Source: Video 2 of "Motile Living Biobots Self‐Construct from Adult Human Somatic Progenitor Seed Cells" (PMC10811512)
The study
The authors grow normal human bronchial epithelial (NHBE) cells, genetically unmodified and from adult donors, as single cells seeded in Matrigel for 14 days. They then dissolve the matrix, move the resulting spheroids to low-adhesive dishes in liquid medium with retinoic acid, and study their shape and behaviour.

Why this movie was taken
It is a low-magnification overview of many spheroids in one field, from a culture method meant to produce them in large numbers. It is a single grayscale transmitted-light view (the paper uses phase contrast for similar images), with no fluorescent markers. Each dark, rounded object is a spheroid. Scale bar 200 µm. The supplement states 2.5 s between frames for 1 hour, but the file has 241 frames, which at 2.5 s would be about 10 min, so the real duration is uncertain. No clock is printed, and the culture day is not stated.

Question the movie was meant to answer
What does each spheroid in the population do over the recording, and how alike or different are they in size, shape and behaviour?

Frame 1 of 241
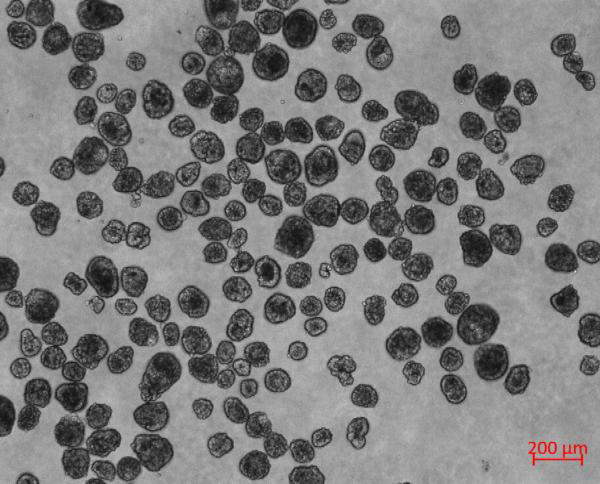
Each spheroid is a small airway epithelium grown from singly seeded donor cells, though not necessarily a clone: in a related study of the same kind of culture, more of the tracked spheroids enlarged by merging in the matrix than grew from one ancestral cell (PMC12376695). In airway cultures, basal cells divide in Matrigel and give rise to secretory and multiciliated cells around a lumen, with their apical surfaces and cilia facing inward. Once the matrix is removed, such epithelia can turn inside out and bring the cilia outside (PMC12376695), and retinoic acid supports ciliated differentiation. Dynein-driven beating would then push on the medium, and how cilia are distributed over the surface should decide whether a spheroid travels straight, circles, spins or stays put. The movie tests that range of behaviour across a population.

The culture now holds well over a hundred separate, compact spheroids, mostly about 60–180 µm across, so growth has varied widely between them. Many have a smooth, continuous margin, as expected of a cohesive epithelium, while others are lobed, pear-shaped or bumpy. Some have a paler interior or a dark core, perhaps a lumen, or retained mucus and dead cells, though thickness alone also darkens large spheroids. Several touch in pairs or chains, and the bilobed ones may have merged in the matrix or may have grown that way. Cilia are too fine to resolve here and one frame cannot show motion, so polarity and motility remain open.

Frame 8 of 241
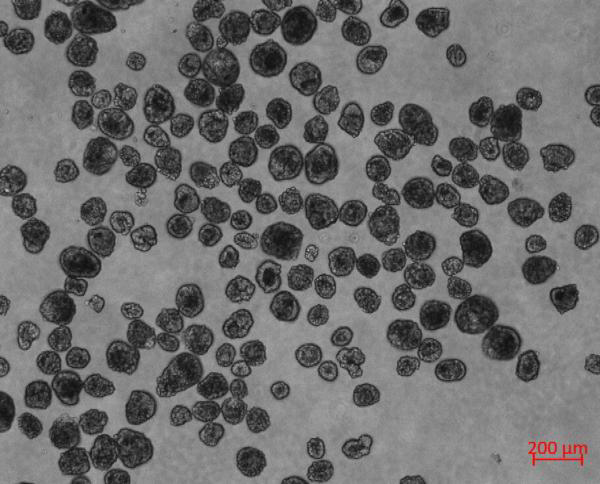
The spheroids are actively moving, each in its own way, which makes outward-facing, beating cilia on many of them likely. In the left-hand group, a large oval spheroid travels about 100 µm and swings its long axis from steep toward horizontal, while tiny bodies nearby barely shift. Below the two largest right-hand spheroids, another oval turns roughly a quarter turn with little net travel. Directions differ between neighbours, so one uniform drift cannot explain the pattern. Uneven ciliary thrust around each body would produce such mixtures of travel and turning. Loose debris also moves, however, so fluid currents, perhaps stirred by the cilia themselves, probably carry some spheroids along.

Contacts are changing too: a small touching pair on the left separates, so contact in the first frame did not always mean fusion. The joined pair in the upper right-centre instead moves as one unit, consistent with firmer adhesion. Outlines persist through these moves, so the epithelia are moving as whole bodies rather than remodelling.

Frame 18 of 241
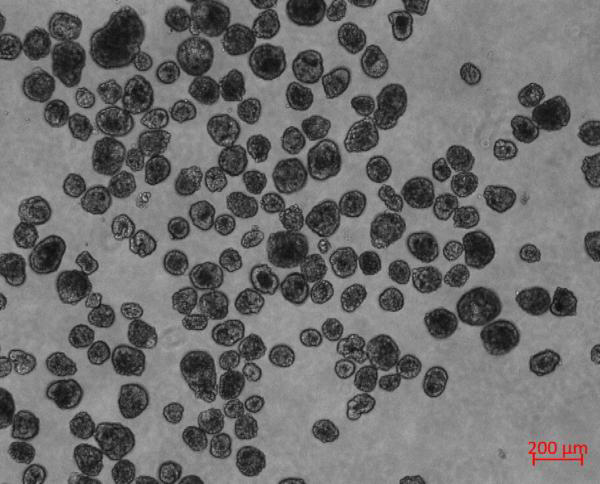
Individual spheroids are keeping their own style of movement, as expected if each carries a lasting, uneven layout of beating cilia. The large oval keeps turning one way, counterclockwise through horizontal to steeply tilted, while travelling roughly 130 µm. The pear-shaped spheroid swings its bumpy tail in the same sense, but the joined pair in the upper right-centre rotates clockwise, again as one unit. Opposite turning argues against a single swirl, though local currents remain possible because some loose debris drifts.

Other spheroids hardly travel: the two largest right-hand ones stay side by side and a pale pair on the left stays nearly in place. They may have few outward cilia, balanced thrust or contact with the dish. A lobed spheroid over 200 µm long also moves fully into view, so large size does not prevent displacement.

Below centre, several spheroids gather around a bumpy one. They keep separate outlines, so this is contact, perhaps brought about by swimming or flow, not yet fusion.

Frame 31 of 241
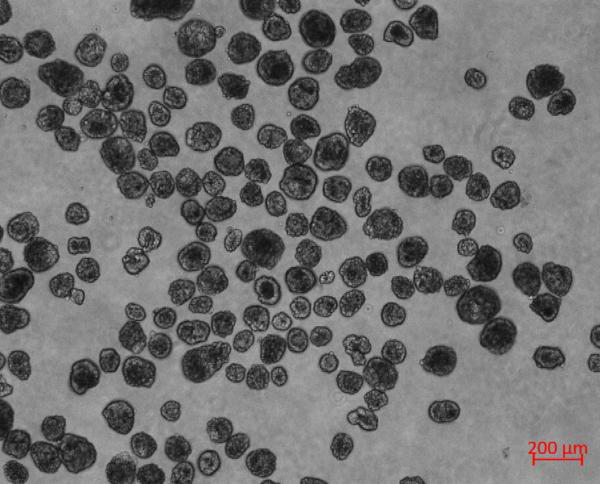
Several epithelia now show a lasting turning bias as complete circles, as off-centre ciliary thrust would produce. In open medium near the bottom, a small bilobed spheroid and a rounder one each swim most of a counterclockwise loop, over paths of more than 300 µm. At lower left, a spheroid with a lateral bump turns more than once counterclockwise while circling, whereas a blunt-pointed one just below it spins about 300° clockwise with little travel. Opposite senses so close together exclude one shared swirl.

Turning spheroids may also move their neighbours. In the isolated trio on the upper right, two small spheroids circle counterclockwise by roughly a quarter turn around the large one, and one loses contact on the way. A small waisted spheroid on the left turns clockwise beside a large dark one, then holds its angle as that neighbour moves off. Flow or friction from the larger body could carry them, though their own thrust may contribute.

The pear-shaped spheroid swings its tail about 90° counterclockwise while its body barely travels. The joined pair keeps turning clockwise and travels about 170 µm. The two largest right-hand spheroids still stay put. The cluster below centre reshuffles and sheds a member, without visible fusion.

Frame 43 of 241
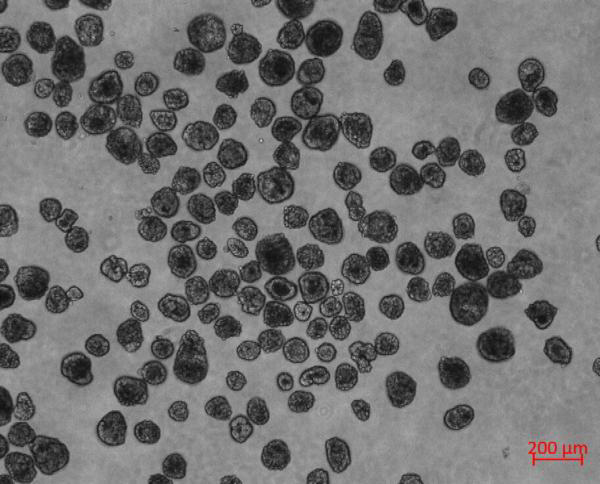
Contacts between spheroids mostly remain reversible, while the handedness of turning persists, which supports a lasting thrust pattern in each epithelium. The cluster below centre has dispersed, leaving its bumpy member alone. The two largest right-hand spheroids, long side by side, have come apart, while two members of the nearby trio joined the upper one and left the third behind. A newcomer crossed open medium toward the isolated upper-right group, then slowed sharply on contact, as expected if its neighbours block its path.

The spheroid with a lateral bump at lower left makes a little more than one full counterclockwise turn while its whole body travels round a circle roughly 100 µm wide, over a path of about 260 µm. Its thrust therefore both drives and turns it, rather than being pure torque. A small round spheroid below centre loops the same way, and a dark one at lower right turns about once clockwise. The pear-shaped spheroid turns counterclockwise. The joined pair and the pale pair continue clockwise as units, suggesting firm adhesion within each. The small waisted spheroid is caught between two neighbours, and this chain tilts and drifts together. Whether it holds by adhesion, mucus or flow remains unclear; its members keep separate outlines.

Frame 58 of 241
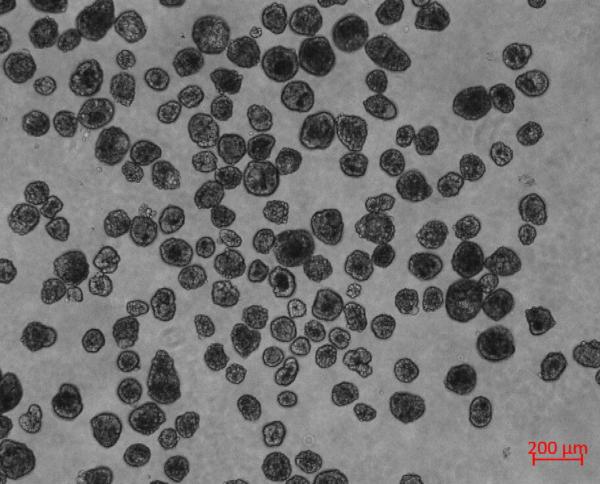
The pear-shaped spheroid shows that a turning style is not fixed. Earlier it seemed to produce mostly torque, but now it travels about 130 µm, while its tail swings briefly clockwise, then back, for little net rotation. Two small neighbours move with it while others close by hardly shift, so local flow or pushing probably adds to its own ciliary thrust.

Other bodies keep their handedness. The joined pair, which has moved up to the top and now looks elongated, turns clockwise by more than 90°, so it is one lasting body. The bumped spheroid at lower left completes more than another counterclockwise turn along its circular path. The pale left pair turns a further quarter turn clockwise, slowing as a large dark spheroid travels about 170 µm and reaches it, as contact drag would predict.

Contacts still form and break. In the upper-right group, the large member moves away with one neighbour, while a small visitor curves past those left behind and leaves the field. The waisted spheroid's chain gains a fourth member. Outlines remain separate, so fusion is still not evident.

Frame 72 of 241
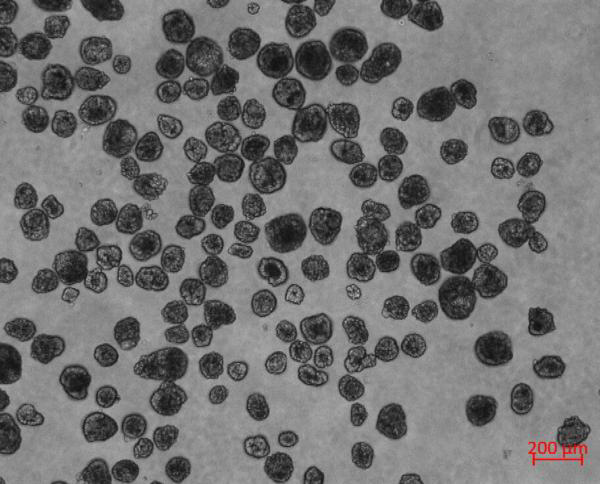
Individual epithelia here show nearly the full range of motion, from straight travel to almost pure turning, as expected if cilia are distributed differently on each. A bumpy spheroid near the lower right edge travels roughly 300 µm along an almost straight path, while its two nearest neighbours hardly shift and debris near the end of its route stays put. That favours its own ciliary thrust over a bulk current, although the debris may be stuck to the dish. One of those neighbours, an oval, turns clockwise largely in place. Between these extremes, a small round spheroid below centre swims more than one counterclockwise loop, a path of about 370 µm for under 100 µm of net travel.

The pear-shaped spheroid resumes its counterclockwise turn, swinging its tail about 90° with modest travel, so the earlier reversal was brief. The joined, elongated spheroid near the top continues clockwise by about another quarter turn. A bilobed spheroid beyond the pear's tail also turns clockwise while travelling, keeping its small partner alongside.

The pale left pair, against its large dark neighbour, turns only slightly, supporting contact drag. Separate outlines still give no evidence of fusion.

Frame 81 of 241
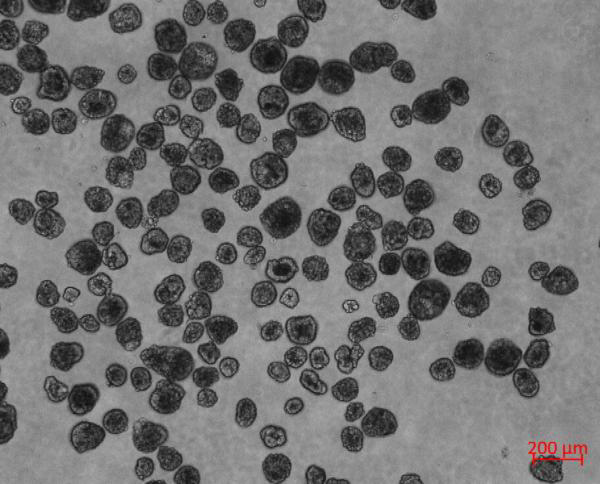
Individual spheroids now steer along curved paths, as expected when off-centre ciliary thrust both drives and turns a body. An oval on the far right leaves its partner, arcs clockwise and meets its small neighbour again. At lower right, a dark spheroid covers about 230 µm, first veering away and then curving up to a large one that hardly travels, and a smaller body follows. The bumpy dark spheroid above them stays fixed with its orientation unchanged, which argues against bulk flow, though it may be stuck.

On the left, a dark-cored spheroid travels almost 300 µm through a gap in the crowd. It contacts a small oval, which then moves ahead of it, so pushing or its ciliary current probably transmits force.

The joined, bilobed spheroid near the top reverses its long clockwise habit and swings well over 90° counterclockwise as a unit. Its outline shortens and its waist reappears just as this begins, so it has probably rolled to show another side. The pear-shaped one turns clockwise by roughly 25°, so its counterclockwise bias also has interruptions. Contacts keep forming and breaking, without visible fusion.

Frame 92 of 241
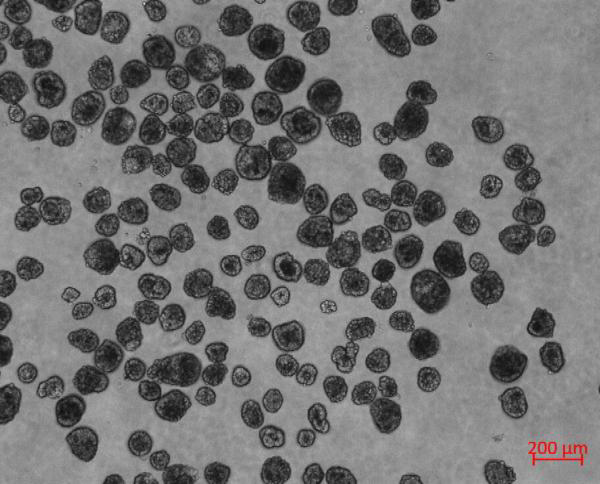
Individual spheroids are following repeatable curved paths, as expected when an off-centre ciliary thrust is fixed in the epithelium. The far-right oval continues its clockwise arc for a net 240 µm or so, and its small neighbour swings clockwise around it as both reach the end of the nearby chain. The dark lower-right spheroid leaves the large one and hooks clockwise, away and then upward, so contact had not bound them. A small round spheroid beside its path swims a full counterclockwise loop, about 300 µm long, so the two senses occur side by side.

Torque shows best in the small waisted spheroid right of centre, which leaves its bumpy neighbour and makes about half a clockwise turn. The bilobed one near the top first continues counterclockwise through vertical, then changes outline within a few frames, as if rolling over, and resumes turning clockwise while travelling with its small partner.

The large dark central spheroid advances about 140 µm and meets a rounder one. A small body catches its rear, then falls behind, perhaps briefly drawn in by its wake. The bumpy dark spheroid at the right still barely moves. Outlines stay separate, so fusion remains unsupported.

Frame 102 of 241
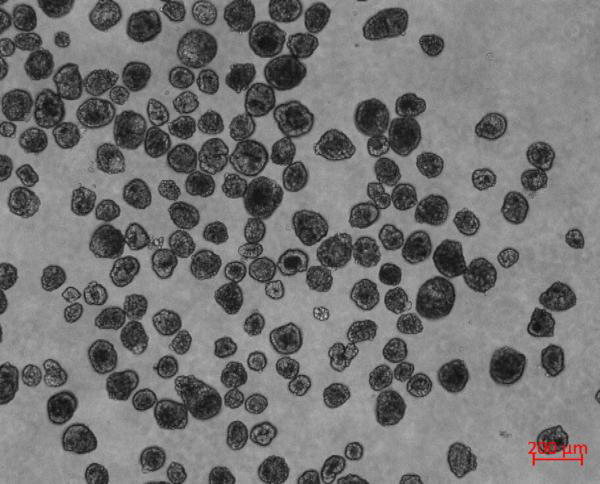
Several epithelia keep swimming clockwise loops, strengthening the case for a persistent off-centre ciliary thrust. The far-right oval bends away from the chain, down and then back inward, along nearly 400 µm. Its small companion advances while they touch, then stops once the oval leaves, so it was probably carried rather than swimming. The dark lower-right spheroid traces a similar clockwise curve of nearly 300 µm, while the bumpy dark spheroid and the large body nearby stay fixed, which again argues against a shared current.

The elongated bilobed spheroid near the top turns clockwise by over 100°, through vertical to almost horizontal, so it has returned to the sense it held before its counterclockwise spell. Its small partner meanwhile spins almost a full turn the other way. The pear-shaped one also swings its tail clockwise, by about 45°, while travelling roughly 140 µm.

A large dark, round spheroid crosses open medium and joins the upper-right group, trapping a small member between two large ones. Separate outlines still indicate contact, not fusion.

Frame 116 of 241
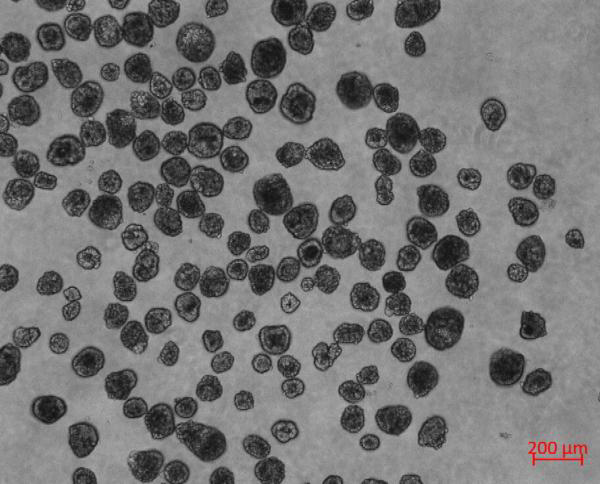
Individual epithelia keep repeating their own turning pattern, which supports a ciliary thrust pattern fixed in each body. The elongated bilobed spheroid near the top makes nearly another half-turn clockwise, through vertical and back to nearly horizontal, so clockwise turning is its usual bias despite the earlier counterclockwise spell. Its small partner, a few tens of micrometres away, circles and spins more than once counterclockwise, so it drives itself and is not simply dragged by its large neighbour. The dark lower-right spheroid also completes a clockwise turn and a closed loop. The far-right oval extends its clockwise path: it comes inward, meets its small companion, then bends up and outward while the companion slips around to its other side, probably carried by flow or contact.

The pear-shaped spheroid instead travels roughly 170 µm with little rotation, so its balance of thrust and torque, or its contact with neighbours, does vary.

In the crowded left region, a pale granular spheroid curves about 260 µm around a large dark one that shifts far less. The upper-right group holds, then its upper large member leaves quickly with one neighbour, freeing the trapped small body. That contact was therefore not fusion.

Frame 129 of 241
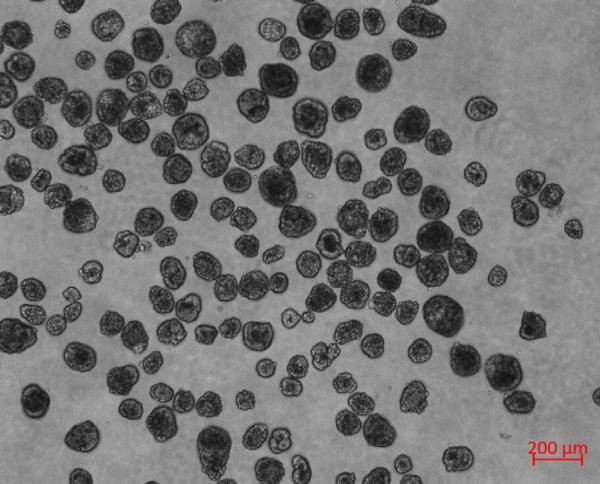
Clockwise-turning epithelia complete further cycles here, which fits an off-centre ciliary thrust built into each body. The small waisted spheroid right of centre rotates about 250° clockwise almost in place, the same sense as its earlier half-turn. The dark lower-right spheroid goes further, closing a small clockwise loop before drifting outward to its large neighbour, while the bumpy dark one nearby stays fixed. The far-right oval leaves its companion, arcs down and inward, then slows as it meets the chain of dark spheroids; the companion follows briefly and then stays put, again suggesting it was carried. Handedness is not shared, because the big tailed spheroid at the bottom swings its tail over 100° counterclockwise.

Near the upper centre, a small partner passes clockwise beneath a large dark spheroid and separates. The pointed spheroid below pivots clockwise about its tip, still touching its partner, as an oval arrives alongside, so pushing or the oval's ciliary current may drive the swing. Contacts change without visible fusion.

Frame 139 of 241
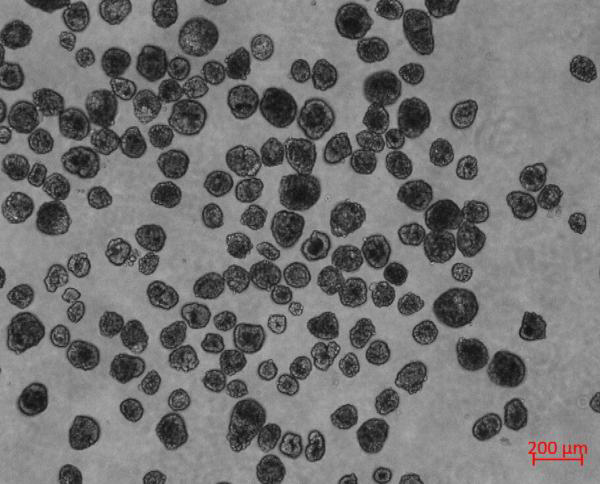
Single epithelia keep repeating their loops, the best evidence yet for an off-centre ciliary thrust that stays fixed in each body. The dark lower-right spheroid leaves its large neighbour and returns, tracing a nearly closed clockwise loop about 100 µm wide, as it did before. An oval from below swims up and bends clockwise down again, ending beside a polygonal body that has separated from the same large spheroid. The elongated bilobed spheroid at the top turns clockwise by another 50° or so. The bumpy dark one at the right still does not move.

Balance between torque and travel varies elsewhere. The small waisted spheroid, which had spun almost in place, now travels roughly 180 µm toward the top with little turning, and a rounder neighbour follows it into a loose cluster, perhaps drawn along by its flow. The big tailed spheroid moves about 160 µm body-first, its tail swinging slightly clockwise rather than counterclockwise.

Three dark members of the right-hand chain shift together while a fourth moves off; separate outlines still indicate contact, not fusion.

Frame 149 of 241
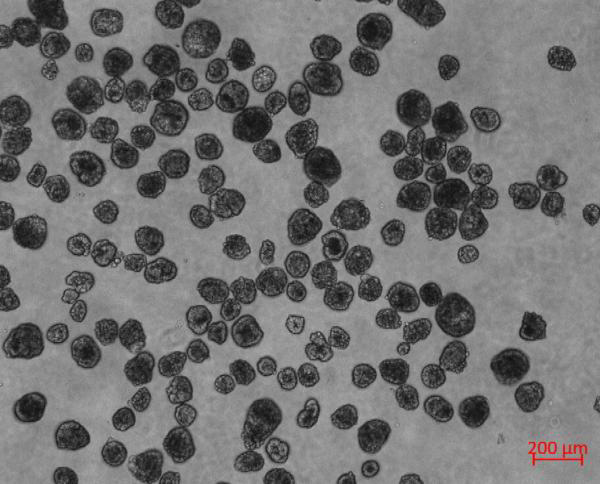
Ciliated spheroids are gathering and scattering at once, which suggests that neighbours interact through contact and through the flows their cilia make. Right of centre, two large dark spheroids and several small ones travel roughly 120 µm together. The dark chain below them shifts upward, and the two groups meet in a loose cluster of more than a dozen. Nearby bodies move less, so a local flow probably helps. All keep separate outlines, without fusion.

The oval left of this group swims roughly 250 µm along a clockwise arc and passes between two spheroids as they part. Beside it, the pointed spheroid swings counterclockwise by about 130° with little travel. The elongated bilobed one at the top turns more than 120° clockwise again, supporting its usual bias, while its small partner keeps spinning counterclockwise.

A small body closes on the large dark central spheroid and follows its rear, as one did earlier, perhaps drawn by its wake. At lower right, a dark spheroid leaves its large neighbour and descends beside an oval pair, which separates as it approaches. The bumpy dark one remains fixed.

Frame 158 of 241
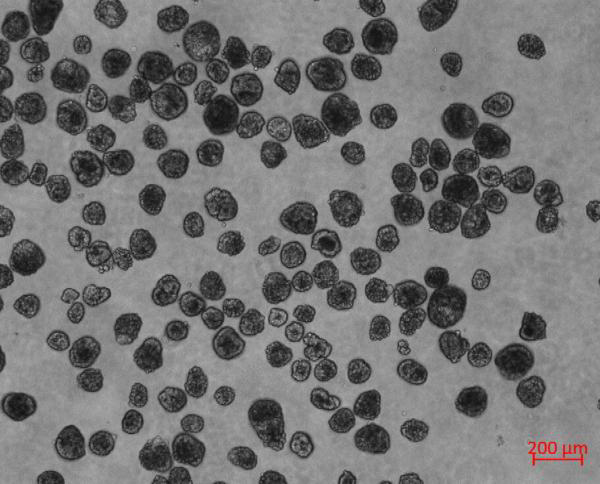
The large spheroids are powerful enough to shed or rearrange smaller neighbours, probably through cilia-driven flow and contact. The dark central one slides counterclockwise around a pointed granular spheroid, covering about 200 µm; the small body at its rear keeps up at first, then falls behind, as an earlier follower did. This favours temporary drag or entrainment over adhesion.

Right of centre, the two large dark spheroids shift outward together by nearly 200 µm, while the dark core of the cluster below hardly moves. One small member is left outside the group, and the far side links loosely to the neighbouring trio, so the gathering is already reorganising without fusion.

Turning biases persist: the elongated spheroid at the top rotates clockwise by about 100° through vertical, and the big tailed one resumes its counterclockwise swing, about 50° with little travel, so its earlier clockwise motion was brief. The bumpy dark one remains fixed.

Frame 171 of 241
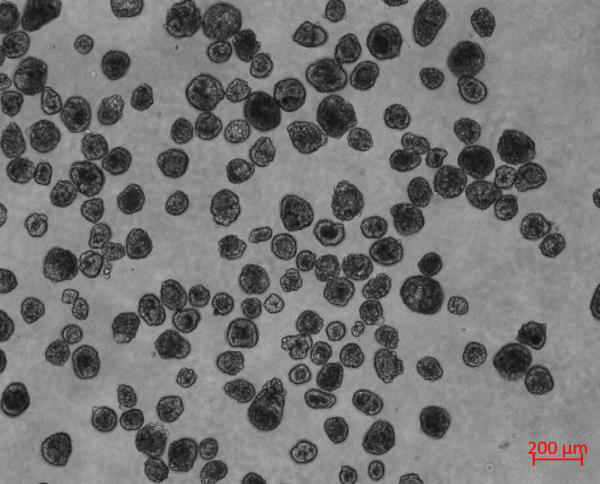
Large epithelia now seem to stir the small ones around them, most likely because their cilia set the nearby medium turning. The large spheroid right of centre that keeps its dark partner attached turns clockwise by about 85°, and neighbours on both sides circle it in the same sense: a small pale one slips from upper to lower right, while an oval and a lobed body climb its opposite flank. In the upper-right cluster, one of the two large dark spheroids leaves its mate, its oval companion swinging about 100° clockwise around it, so their shared travel was not fusion.

Handedness still belongs to each body. The tailed spheroid swings its tail counterclockwise by about 140° almost in place, then slows. A small oval nearby curves counterclockwise for roughly 200 µm while its axis turns about half a circle, which links steering to body rotation. Conversely, the elongated top spheroid turns clockwise by some 145°, its small partner spins more than once counterclockwise, and the dark lower-right one traces about three quarters of another clockwise loop. The bumpy dark one, still for a long time, pivots about 70° and shifts some 30 µm against its large neighbour, so it is not permanently stuck.

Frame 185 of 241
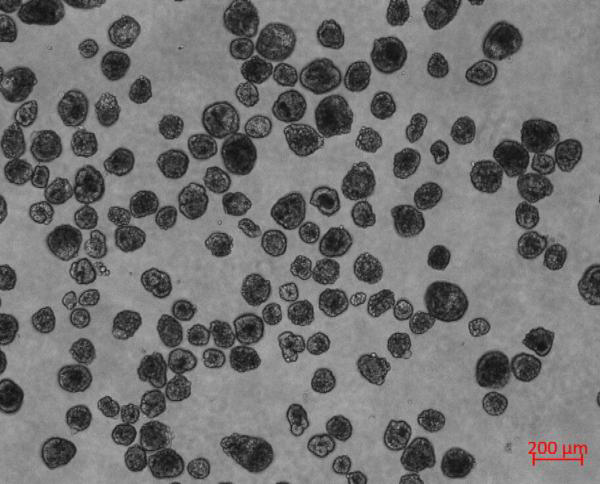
Small spheroids move around a large dark central one in both directions, so a single swirl or surface friction cannot be carrying them all. A small pale spheroid sweeps about half a turn counterclockwise, from its lower flank, beneath it, to the opposite upper flank, and strays to about 200 µm between centres before closing in again. At the same time a granular one slips beneath it clockwise, while the large body itself hardly rotates. Own ciliary swimming, bent by the neighbour, fits this better than transport. Right of centre, the large spheroid does turn clockwise, by about 165°, as it moves off by about 100 µm and leaves its dark partner behind, so long contact was still not fusion. Several small spheroids stream toward it and line up behind, one covering about 280 µm, perhaps drawn by its wake or swimming themselves.

Single-body biases persist. The dark lower-right spheroid sweeps another clockwise arc, roughly 450 µm long and wider than its earlier 100 µm loops, so turning sense seems steadier than curvature. The tailed spheroid resumes, swinging its tail about 85° counterclockwise while travelling some 180 µm. The upper-right dark body also leaves its oval companion, and a dark bumpy one right of centre stays fixed.

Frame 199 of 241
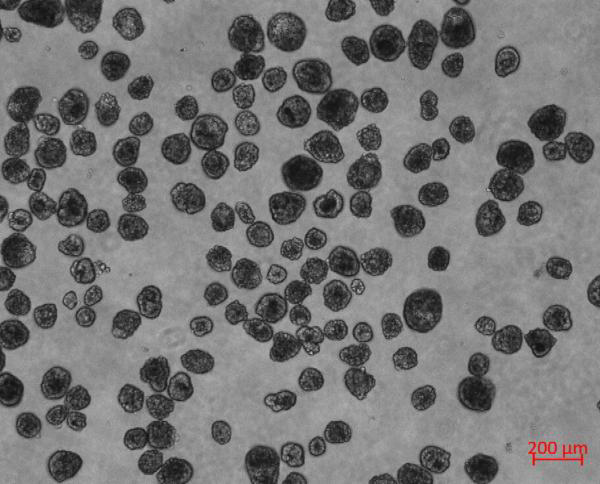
Spheroids near the dish floor also roll in three dimensions. The large oval left of centre hardly travels, yet its cleft appears, fades and returns, most simply because it rolls and shows different sides. Some apparent variety in shape may therefore be orientation, and bilobed outlines in single frames are weak evidence of fusion.

At lower right, a small round spheroid circles about half a turn counterclockwise around the large one, from below to above, while the large body turns over 100° the same way, shifts roughly 115 µm, and their companion leaves. The shared sense fits transport by flow or surface friction. However, the small body had already been swimming counterclockwise loops by itself since about frame 129, so its own thrust, held against the neighbour, could explain the orbit equally well. The dark polygonal body nearby stays in place.

Off-centre thrust also shows clearly: an oval leaves the upper-right group and sweeps a clockwise arc of about 500 µm, back beneath it. The large dark central spheroid lingers, then departs along a clockwise curve, leaving its neighbours behind. Individual biases hold, with the elongated top spheroid turning clockwise by about 140° and the tailed one counterclockwise by over 100°.

